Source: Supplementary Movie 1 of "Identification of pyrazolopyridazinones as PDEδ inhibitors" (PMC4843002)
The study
PDEδ helps keep Ras family proteins in their normal place in the cell. The authors compare two compounds aimed at its prenyl-binding pocket, Deltarasin and the newer Deltazinone 1, and PDEδ knockdown, in a panel of human pancreatic cancer cell lines.

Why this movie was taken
It is the vehicle control for one line in a set of six long-term movies (PANC-1 and Panc-Tu-I cells, each with DMSO, 5 µM Deltarasin or 10 µM Deltazinone 1), made to accompany impedance-based growth measurements. PANC-1 cells carry KRas G12D and were classed in earlier work as not depending on it. DMSO, the solvent, was added immediately before filming. Single panel, greyscale, apparently transmitted light; no fluorescent marker is mentioned. One frame per hour; the printed clock (hours:minutes) runs from 00:00 to 71:00. No scale is given.

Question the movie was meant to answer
How do PANC-1 cells behave over about three days with solvent alone, in number, shape, spreading, division and any death, as a baseline for the drug-treated movies?

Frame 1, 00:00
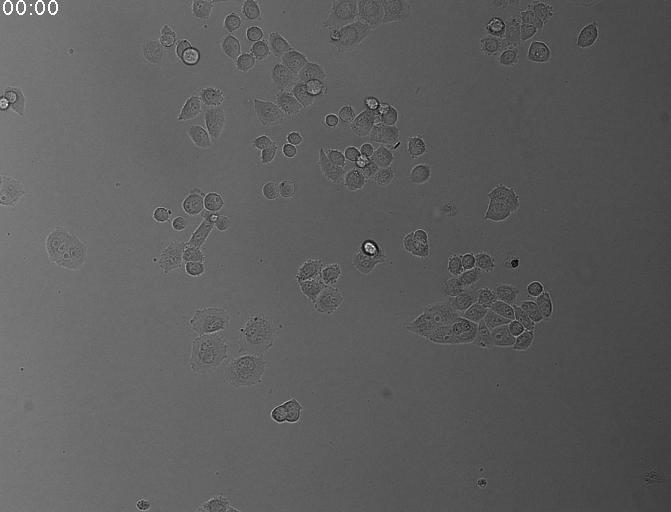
PANC-1 cells are human pancreatic ductal carcinoma cells that still keep an epithelial habit: they grip the substrate through integrin adhesions, spread by actin-driven protrusion, hold neighbours in islands, and round up to divide. Their KRas G12D signals from the plasma membrane. PDEδ helps keep it there by binding the farnesylated tail of Ras that has strayed onto internal membranes and passing it on for return to the surface. Here that cycle is left alone, since the cells have received only DMSO, so the movie sets the growth, division and death that the drug-treated cells will be judged against.

At the start the population is sparse and unevenly attached. Some cells lie flat and broad with a visible nucleus and a ruffled or spiky margin, probably filopodia or retraction fibres; others are small and compact, and one tight island is already packed cell against cell. The many small round cells are probably still spreading after plating, though some may be in mitosis, which a single frame cannot settle. A few bright, refractile cells sitting on others are loosely attached, either mitotic or dying, and a few dark, shrunken bodies are probably dead. Much bare substrate remains, so space should not yet limit growth.

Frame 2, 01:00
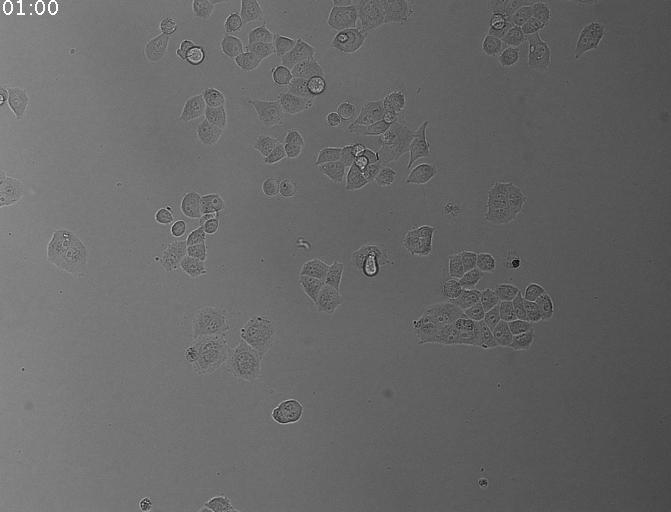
The cells are re-spreading and pulling into closer contact, the expected result of actin-driven protrusion and new adhesions in healthy epithelial cells. Within an hour, many small round cells have become flat and angular, and a spiky group of four near the centre now forms a smooth-edged, polygonal patch. In the large upper-central cluster, cells have broadened, and a compact, spiky cell at its border has stretched into a long, pointed shape.

So many cells flattening together argues against mitosis for most of the round cells seen at the start. Because established islands were already present, I suspect that medium exchange or cooling made some attached cells contract onto retraction fibres, and that they are now recovering; late attachment after plating remains possible. Recovery is uneven: an isolated pair stays round, and another pair has drawn into a compact oval. A granular, blebbed body now abuts one large flat cell, probably debris or a dying cell. No division is clear yet.

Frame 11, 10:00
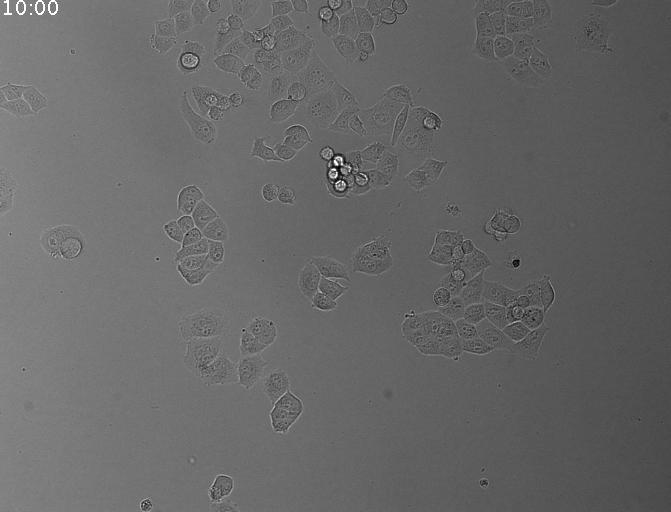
The population has moved from recovery into growth: cells are dividing while crawling and merging islands. The clearest case is among the large flat cells low in the field, where one rounded by 04:00 and two smaller cells stood in its place by 06:00; its upper neighbour also became a pair. Both pairs had re-spread by 10:00, as healthy daughters do once mitotic cortical tension relaxes.

Broad cells now link the upper and central clusters, and a small group has joined the packed island, probably through protrusion and cadherin contacts. The refractile cell on a large flat cell spread by 04:00, so that one was neither dead nor irreversibly detaching.

Adhesion remains dynamic. The isolated pair is still round, the polygonal patch above the packed island has contracted, and several central neighbours are round and refractile. Bright cells have persisted there since 07:00, so clustered mitoses, local contraction and early death all remain possible. There is no sign of widespread death in solvent.

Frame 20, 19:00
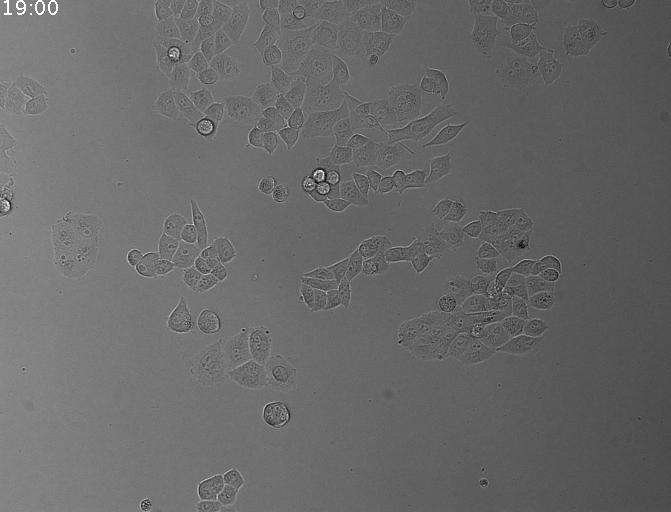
PANC-1 cells continue to divide and are now joining islands into larger epithelial sheets. On the far left, two flat cells rounded together by 11:00 and had re-spread as a patch of four by 14:00, a near-synchronous division of probable sisters. Above the packed island, one cell rounded by 14:00 and was a small pair by 16:00; the daughters were flattening by 19:00, so mitosis finishes normally in solvent. The group of four left of that island has become a cohort of smaller cells and has linked with the large flat cell beside it into a chain reaching the neighbouring cluster by 18:00. Division probably supplies the cells, while protrusion and cadherin adhesion join them.

The contracted polygonal patch was broad again by 15:00 and now holds more nuclei, so its rounding probably included mitoses as well as loss of spreading. It now overlaps a dark, shrunken body; uptake of that remnant is possible but unproven.

The central refractile cluster has persisted too long for ordinary mitosis, though fewer bright cells remain; some may have re-spread. Low in the field, one cell has stayed round since 13:00, from contraction or mitotic delay, and a pair has compacted into one rounded body. Widespread death is still absent.

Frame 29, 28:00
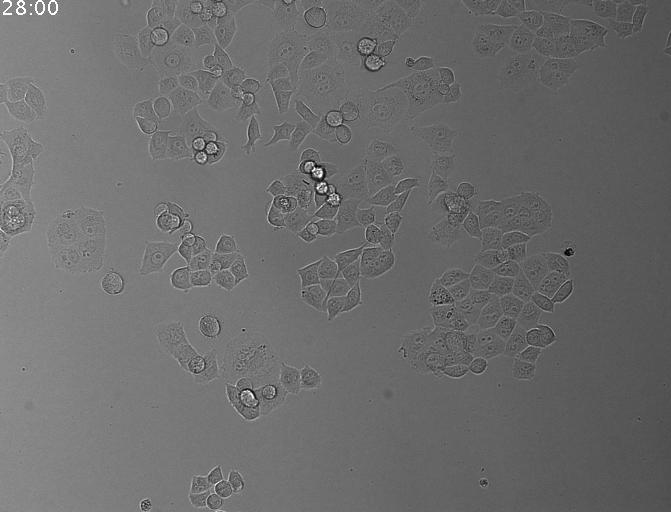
PANC-1 cells keep growing, but their islands are not fixed: cells break contacts and re-form them while numbers rise. The chain parted by 22:00, and its left-hand cohort drew into a compact polygonal island that now touches the central cluster; the link I described earlier was only temporary. Gaps have opened in the upper sheet, while two upper-right groups have fused. This probably reflects traction competing with weak cell–cell junctions; in other work PANC-1 cells expressed vimentin and no detectable E-cadherin [PMC4756684].

At the packed island's lower edge, rounded cells at 24:00, a small pair at 26:00 and flatter cells now suggest another division. Among the large flat cells, the border between two daughters of the 06:00 division vanished between 19:00 and 20:00, leaving one very large cell. Cell fusion or late failure of cytokinesis could explain it.

The long-isolated pair reached the central cluster by 22:00, but one of its cells swelled and blebbed at 23:00 and only granular fragments remained at that spot by 24:00, probably apoptosis. The round cell low in the field has still not spread after fifteen hours, while its flat neighbour rounded and was a pair by 23:00. The dark remnant separated from its patch by 26:00, making uptake unlikely. Refractile cells now cluster in several places; their cause remains unresolved, but general loss is absent.

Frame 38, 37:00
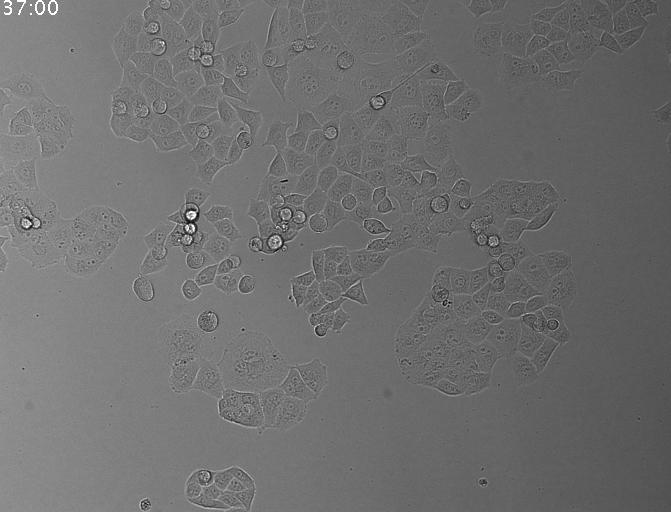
PANC-1 cells are now closing gaps faster than traction opens them. The upper and central groups have fused into a nearly continuous epithelial sheet reaching toward the right-hand cluster, probably as division adds cells and spreading neighbours rebuild cadherin contacts. Cells along one side of the packed island have also spread into a broad, thin lobe over bare substrate.

On the far left, the flat patch of four rounded nearly together from 30:00, and by 33:00 it was broad again with about eight nuclei. That is division of related cells, about twenty hours after the division that made the four, so this small clone is still cycling almost in step. At the lower edge of the upper-left sheet, the refractile group persisted through 34:00 but had mostly flattened by 36:00, weakening my concern about early death.

The round cell above the large flat cells has not spread in twenty-four hours, far too long for typical mitosis, yet it keeps a smooth, unbroken outline. The granular, fragmented body left in the central cluster at 24:00 persists, probably an isolated dead cell not yet cleared. Solvent still permits expansion without widespread loss.

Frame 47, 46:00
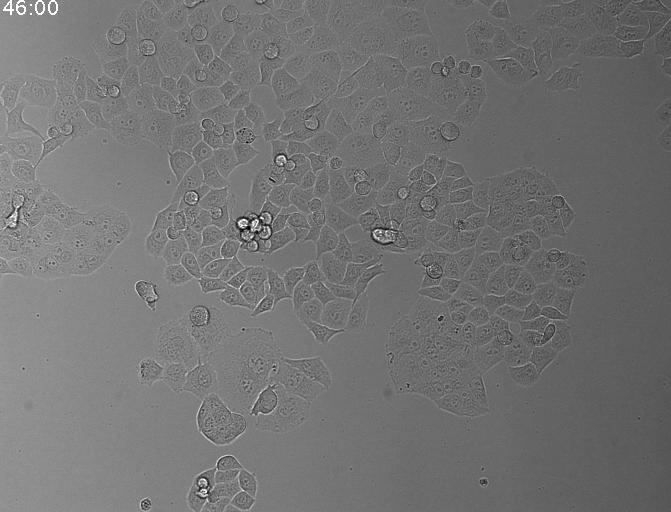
Related PANC-1 cells are probably dividing nearly together, then feeding their daughters into the sheet. In the left-central cluster, a column of about four refractile cells at 38:00 became seven or eight small round cells by 40:00, most of which flattened by 44:00. That doubling and prompt re-spreading favours clustered mitosis over death or simple contraction. A similar bright rosette now sits to its right, but bright cells have long occurred there and its outcome is open.

Spreading and division have joined the left-central cluster, the polygonal island and the upper sheet into one epithelium. The far-left patch linked to that sheet by about 44:00, and the packed island now meets the central cells.

The large flat cells are dividing too: one rounded at 39:00–40:00 and was two flat daughters by 42:00, and another was round at 44:00 and a small pair at 45:00. The cell that has been round since 13:00 now sits over one of those daughters, still unspread, so neighbours complete mitosis while it does not. Within the upper sheet, one rounded cell has been coarsely granular since at least 37:00 but remains intact; its viability is uncertain. Clear death remains scattered, against net growth in solvent.

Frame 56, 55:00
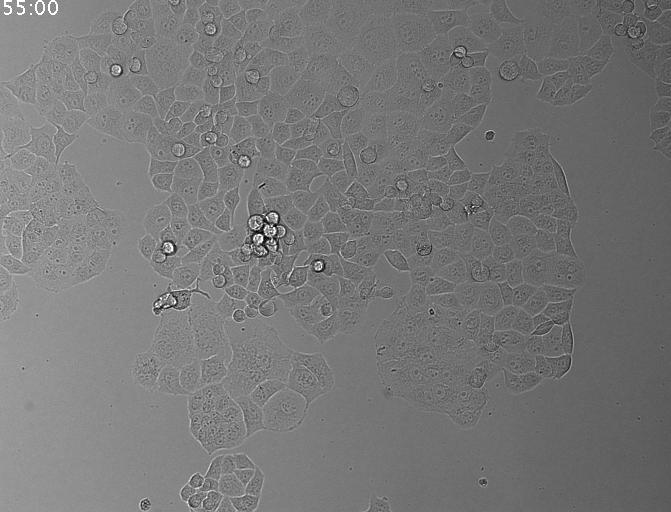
PANC-1 cells are now closing the remaining gaps between islands, with division supplying cells and spreading carrying them over bare substrate. The central sheet has filled a cleft beside the refractile rosette, narrowed the bay beside the packed island, and reached the large flat cells below. At the left edge, cells have filled in around the tapered cell that bridged the far-left patch and the upper sheet, although a bay still opens beside it. Three cells rounded at that patch's lower edge at 48:00 were flat by 49:00, and a flat cell low in the field rounded at 47:00, was a pair at 48:00 and two flat daughters at 49:00. Rounding in the bottom island was likewise followed by more, smaller cells.

The rosette has stayed bright for nine hours, so ordinary mitosis cannot explain it; its cells are probably loosely attached above the sheet, their viability unknown. The smooth-edged island low in the field, contracted at 46:00, spread against its neighbours again by 51:00. The cell that had been round since 13:00 flattened by 49:00, about thirty-five hours later. It then met a rounded cell that had left the left-central cohort at 28:00, and by 54:00 both bore branched processes, either outgrowths or retraction fibres. The granular cell in the upper sheet remains intact.

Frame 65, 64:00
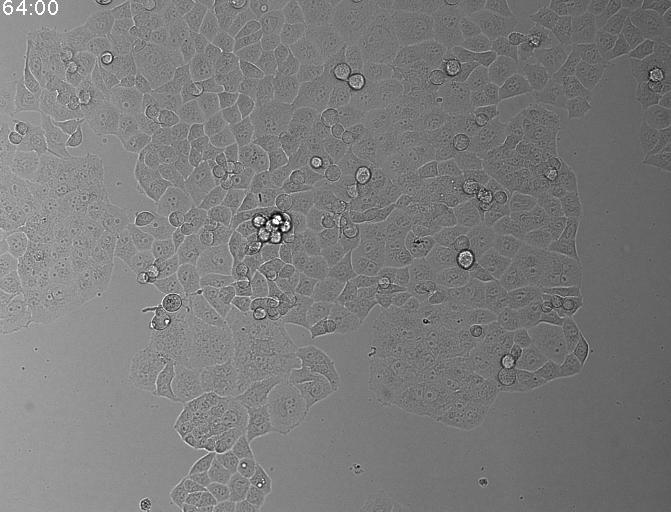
The PANC-1 islands are becoming one epithelium, and division continues despite increasing crowding. Cells from the upper sheet and the right-hand cluster have filled the bay between them, the upper-right gap has closed, and the cleft above the rosette sealed by 60:00. The bottom island now joins the group above it, probably as spreading cells rebuild cadherin contacts.

Below the rosette, two refractile cells at 58:00 became a row of about five round cells by 60:00, several of which had flattened by 64:00. At the right-hand cluster's lower edge, a cell rounded at 60:00 and was a pair by 62:00. Both sequences favour mitosis. A cell right of the rosette broke into small vesicles by 62:00, probably apoptosis, but such loss remains isolated.

The rosette persists after eighteen hours, its viability still unknown. The granular cell of the upper sheet has flattened into its neighbours, so it was alive. The long-round cell rounded again by 58:00 with its thin processes left in place, so at least some of them are probably retraction fibres.

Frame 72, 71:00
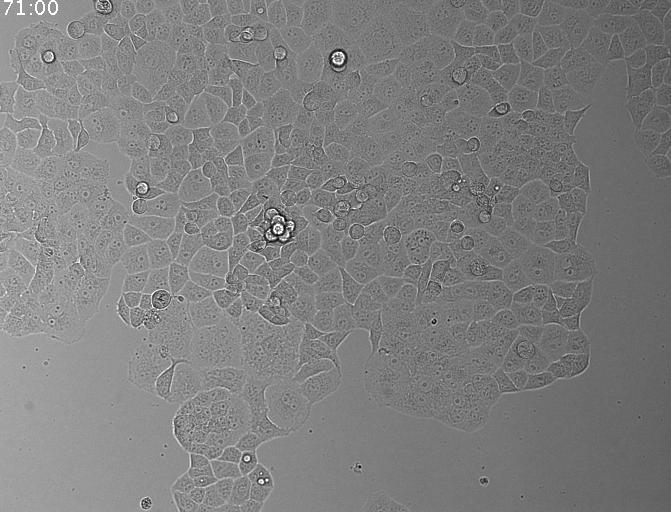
The PANC-1 cells end the run as a nearly continuous, growing epithelium. The far-left sheet has widened until it meets the central sheet along much of the seam, and a tapered cell now reaches across the notch beside the packed island. Edges facing open substrate have advanced little, so new cells mostly pack into a cobblestone. Below the rosette, most of the remaining round cells flattened into polygonal neighbours, strengthening the reading of completed mitoses.

Near the upper centre, one cell of the refractile pair flattened by 65:00, as a daughter would, and a large cell that rounded beside it at 66:00 appeared as two smaller ones at 67:00, consistent with division. One cell there stayed bright to the end, suggesting delayed mitosis or poor attachment. One of the two cells with branched processes became granular by 66:00 and fragmented by 67:00, probably apoptosis; its companion, round again since 58:00, remains intact beside the advancing sheet. The rosette has persisted for twenty-five hours without dispersing.

The solvent baseline is therefore sustained division and spreading, rounding that is often mitotic or reversible, and scattered death, with bare substrate still available at the end.

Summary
PANC-1 cells attach through integrins, spread by actin-driven protrusion, join neighbours through probably cadherin-based junctions, and round up to divide. With solvent alone, they went from scattered cells and small islands to a nearly continuous epithelium in 71 hours.

By 01:00 many rounded cells had flattened, which probably reflects recovery from handling or late attachment. Divisions were evident by 06:00, when rounded cells gave way to small pairs that re-spread by 10:00. Related cells often divided nearly together: on the far left, two cells became four by 14:00 and about eight by 33:00, roughly twenty hours apart. Until about 28:00 islands joined, parted and rejoined, as if traction competed with weak junctions. By 37:00 gap closure prevailed, and the upper and central groups had fused. A burst of clustered divisions fed the left-central cells between 38:00 and 44:00. By 55:00–64:00 most remaining clefts had closed, and by 71:00 cells were packed into a cobblestone, with bare substrate still at the margins. Most rounding that could be followed ended in daughters or re-spreading, and death was scattered. Ras location and PDEδ activity were not visible.

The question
Under solvent, PANC-1 cells multiply, spread and knit into sheets, with repeated mitoses and only isolated probable apoptosis. The movie answers this clearly in qualitative terms: 00:00 shows sparse cells, 10:00 larger, spread islands, 37:00 fused sheets, and 55:00 and 71:00 a crowded epithelium. Division is supported by the intervals 04:00–06:00, 10:00–14:00, 30:00–33:00, 38:00–44:00 and 47:00–49:00, and death by 22:00–24:00 and 65:00–67:00.

It answers only partly for rates. Hourly frames can miss mitoses and fast deaths, crowding obscures boundaries, cells enter from outside the field, and there is no viability marker. One field without the treated movies cannot show any drug effect or KRas dependence.

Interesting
1. A refractile rosette stayed on the central sheet from about 46:00 to 71:00, with bright cells nearby since 07:00. These may be extruded, poorly attached or dying cells, or survivors resisting detachment-induced death. Its persistence is certain, its viability unknown. Annexin V and propidium iodide imaging, then replating, would distinguish these.

2. Neighbouring patches differ: some cells are large, thin and granular, others small and sharply bordered, and the difference persists after fusion (37:00–71:00). Large, intermediate and small forms are known in this line [PMC4756684]. Polyploidy could contribute: two daughters of a 06:00 division lost their shared border at 19:00–20:00 and remained one giant cell, through fusion or failed cytokinesis. I am confident of the contrast and the lost border, not of the cause. Nuclear and membrane labels, DNA content, vimentin and cadherin staining, and clonal tracing would test it.

3. One cell stayed round from 13:00 until about 48:00, flattened by 49:00, put out or left behind thin processes, and was round again from 58:00 to the end, while flat neighbours divided within one or two hours of rounding. Mitotic arrest with slippage, high contractility or poor adhesion could explain it. The long rounding is certain, the mechanism is not. A histone reporter with a myosin activity sensor would separate them; paired impedance recording would show whether rounding lowers the signal without cell loss.

